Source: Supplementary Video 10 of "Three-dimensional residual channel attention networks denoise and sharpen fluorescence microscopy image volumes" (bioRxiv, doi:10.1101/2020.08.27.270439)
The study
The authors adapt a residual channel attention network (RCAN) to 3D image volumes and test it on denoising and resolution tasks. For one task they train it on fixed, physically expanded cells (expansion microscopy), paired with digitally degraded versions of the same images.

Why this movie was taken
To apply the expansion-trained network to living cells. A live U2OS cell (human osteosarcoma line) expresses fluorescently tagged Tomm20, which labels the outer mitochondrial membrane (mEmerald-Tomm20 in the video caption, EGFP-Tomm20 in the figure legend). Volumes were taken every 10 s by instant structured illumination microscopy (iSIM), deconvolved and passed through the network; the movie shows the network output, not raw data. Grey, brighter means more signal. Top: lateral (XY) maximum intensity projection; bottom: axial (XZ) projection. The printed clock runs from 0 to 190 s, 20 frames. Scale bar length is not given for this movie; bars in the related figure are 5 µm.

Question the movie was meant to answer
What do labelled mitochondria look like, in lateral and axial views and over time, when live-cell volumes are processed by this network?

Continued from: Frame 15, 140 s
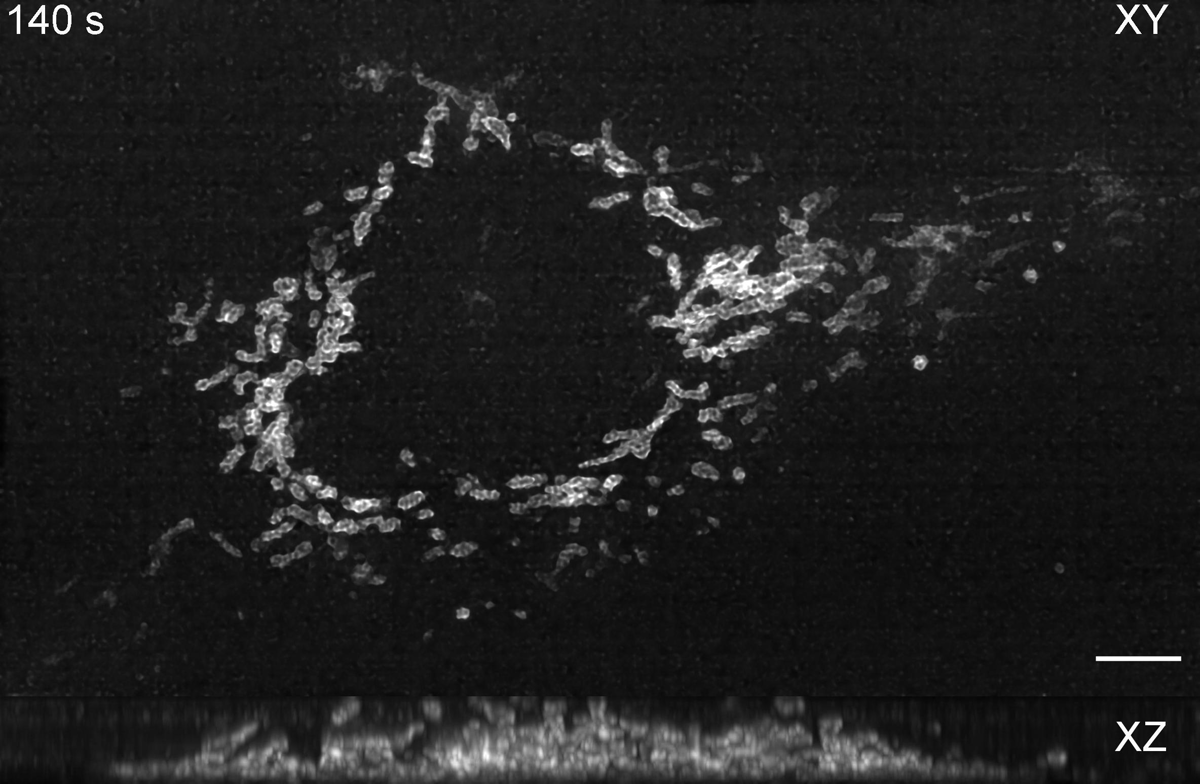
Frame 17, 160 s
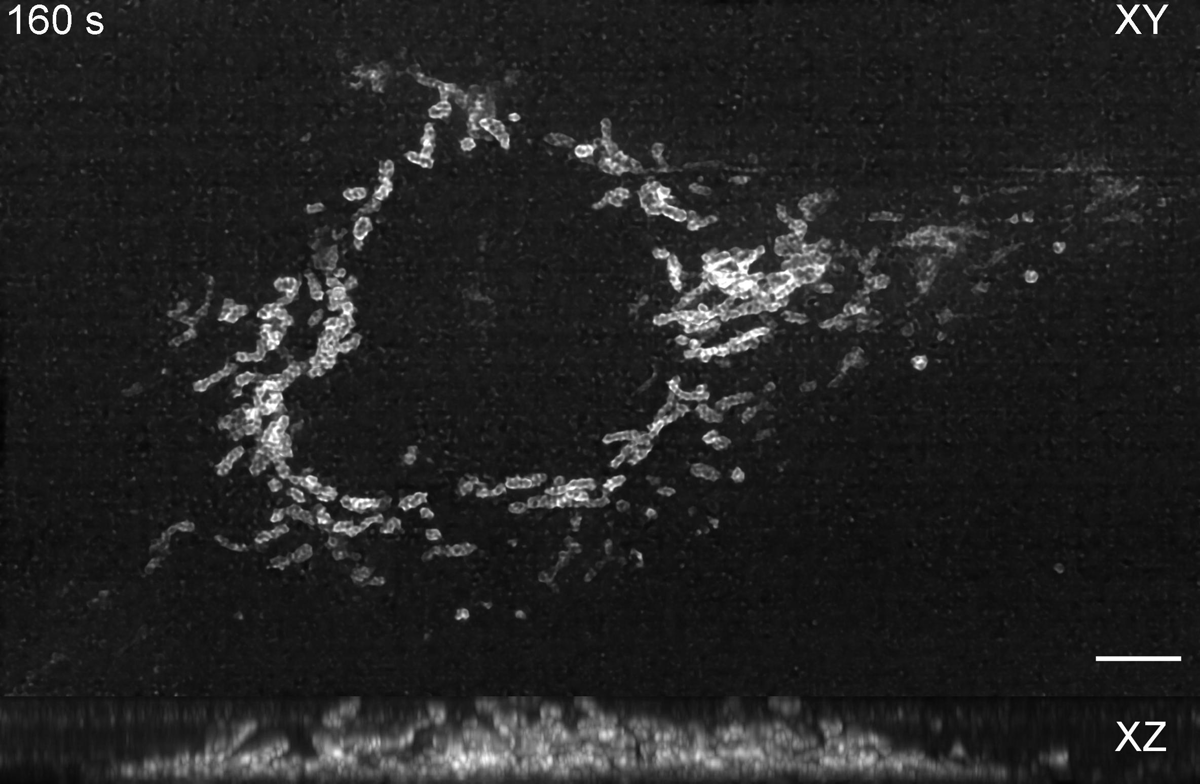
The cell pulls back the tubule it had been stretching. At the lower nuclear edge, the branched mitochondrion's narrow tip retracts between 140 and 150 s, leaving a short, blunt arm beside its neighbouring prong, and shortens a little more by 160 s. The arm had taken about 40 s to extend in uneven steps, so losing most of that length within 10 s would fit a motor letting go and membrane tension drawing the tubule back, although the tip could also have tilted out of view. The stump of its broken upper arm reaches back toward the detached rod and nearly meets it, leaving a narrow gap, while the hooked piece remains beside the stalk, perhaps only touching.

The thin process from the opposite column shortens by 150 s and is only a stub at 160 s. On that same flank, a compact bright mitochondrion shifts against the base of the former arch and can no longer be told from its neighbours at 160 s. Below the nucleus, two rods with a gap at 140 s now meet end to end, by contact or early fusion. The curled mitochondrion's tail, still continuous at 150 s, becomes kinked and segmented by 160 s, which makes the fusion suggested at 140 s less secure. The perinuclear ring otherwise holds, so these changes remain local.

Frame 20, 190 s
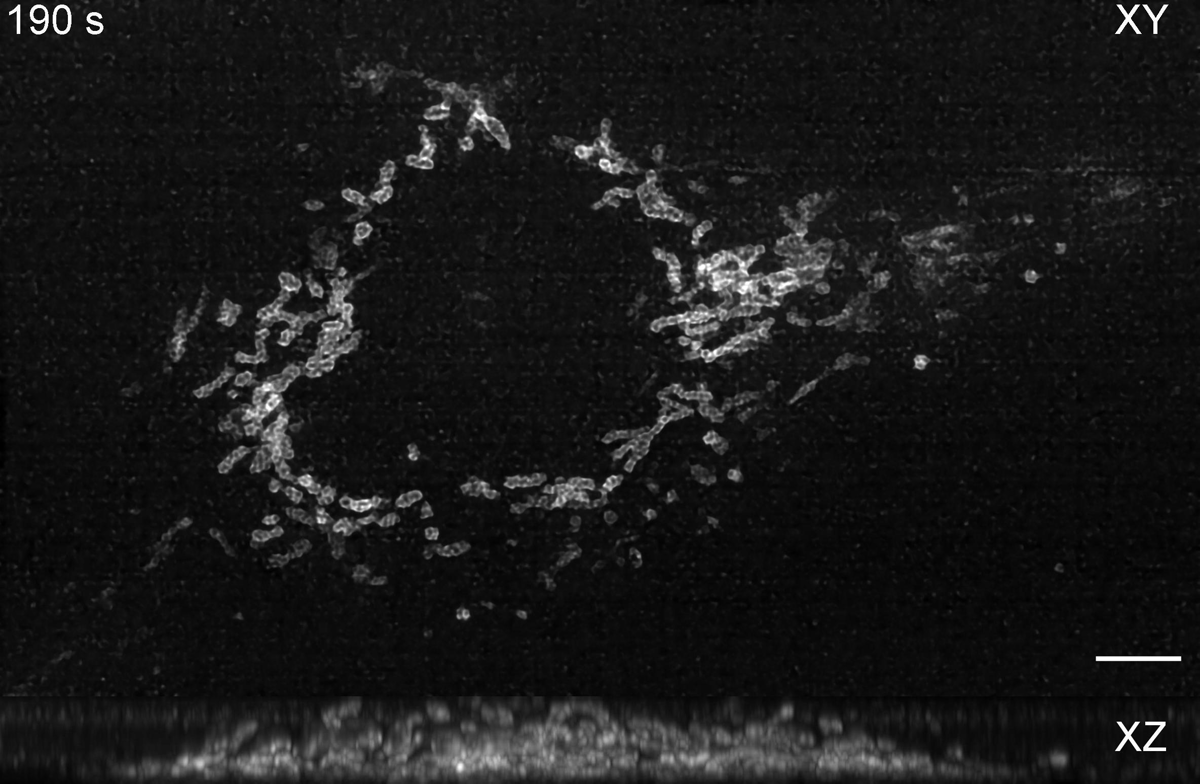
The cell ends the movie still drawing thin tubules out of otherwise stationary mitochondria. Beyond the larger flank cluster, a short rod stretches into a long, tapering tubule by 180 s and lengthens again by 190 s, toward the nucleus. This is the mitochondrion that shot out a thread at 60–80 s, and the new tip ends almost exactly where that one did. A reused microtubule track with dynein drawing the tip inward would explain this, though the track is unlabelled and tilt could add length.

On the opposite flank, the mitochondria at the base of the former arch send a new tubule across the open space, reaching to the column by 190 s; the compact bright body that had moved there is no longer separate and may have supplied it. The column itself sends out its thin process again by 170 s and keeps it through 190 s, so these extensions are not always brief.

At the lower nuclear edge, the branched tubule's stalk thins while its lower prongs open into a clearer fork, consistent with membrane under tension. The rod beside the curled mitochondrion turns and lies apart from its tail at 190 s, and below the nucleus the two rods that met at 160 s separate again, both favouring contact over fusion. Across 190 s the perinuclear ring holds while individual membranes stretch, touch and part; Tomm20 outlines remain traceable, but true fusion or division is unproven.

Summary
This U2OS cell keeps most of its mitochondria in a perinuclear ring, crowded at two flanks and sparse along two extensions. That layout holds for all 190 s, while single organelles move, bend, stretch and touch within tens of seconds. One small body makes a short stop-and-go move at 10–20 s. A column at the nuclear edge extends thin processes at 10–20, 40–50, 130–150 and 170–190 s. One mitochondrion in an extension shoots out a thread at 60–80 s, draws it back by 90 s and repeats this at 180–190 s. A branched tubule draws out a narrow tip by 110–140 s and loses it by 150 s. Several joins come apart again, so many were probably contacts or overlaps. A few changes last to the end: an arched tubule stays parted from 60 s, a dim branched one from 90 s and the branched tubule's outer arm from 130 s, while two rods that met at 60 s stay together.

In mammalian cells generally, kinesin and dynein move mitochondria along microtubules, while mitofusins and Drp1 fuse and divide them. In other work, kinesin KIF5B extends thin tubules that also retract (PMC7478960). Anchorage or crowding probably restrains most organelles here, with motors pulling a few. The movie labels none of this machinery, and Tomm20 alone cannot prove fusion or division.

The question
The movie answers this partly. In XY, Tomm20 outlines rods, rings and branched tubules with dark interiors, clearest at 0 and 40 s, and many can be followed between 10 s volumes. In XZ, mitochondria stack deep around the cell centre, some up to the top of the imaged volume, and thin out toward the edges. Individual outlines overlap heavily there, though slanted rods and some rounded rims can be picked out. The slanted rods show that tilt is a real alternative for apparent changes in length. Over time, the 60–90 s and 110–150 s extensions and retractions show that the processed volumes capture live reshaping. Background noise relative to mitochondrial signal rises about threefold over the movie, and dim mitochondria in the extensions are poorly resolved late on, probably through bleaching. Companion videos of other cells help only in part: in a fixed-cell test the network follows the true outlines but softens the finest rims, and in a live axial view it draws outlines not resolved in its input. Without raw input or an independent reference for this cell, the movie cannot show which fine rims and gaps are real.

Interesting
1. The column beside the nucleus repeatedly sends a thin process toward the nuclear area. The first two arise at different heights; those at 130–150 and 170–190 s share nearly the same place and direction. A microtubule or another organelle may guide the later ones. I am fairly sure of the recurrence, but unsure that it is one organelle or what guides it. Co-imaging microtubules and ER, then briefly applying nocodazole, would test this.

2. One mitochondrion extends a thread toward the nucleus twice (60–80 and 180–190 s), ending almost at the same spot, and rounds up during the first. The branched tubule extends over 40 s and loses its tip within 10 s. Both suggest pulling, then recoil under membrane tension. A tail on a rounded body is typical of pulled mitochondria, which can then retract or divide (PMC10998583). Confidence is good for the shape changes and low for the cause. Faster volumes with labelled microtubules, with and without motor inhibition, would separate pulling from tilt.

3. Lasting partings of the arch, the dim tubule and the branched tubule's arm, with longer tubules looking beaded by 100–190 s, could mean fragmentation. Light stress could promote it, but the beading appears as noise rises, so the network may be breaking up outlines; the arch's gap at 60 s, when the image is still clean, is harder to dismiss. Confidence is low. Varying the light dose, comparing raw data and adding a matrix marker with photoactivation would distinguish these.

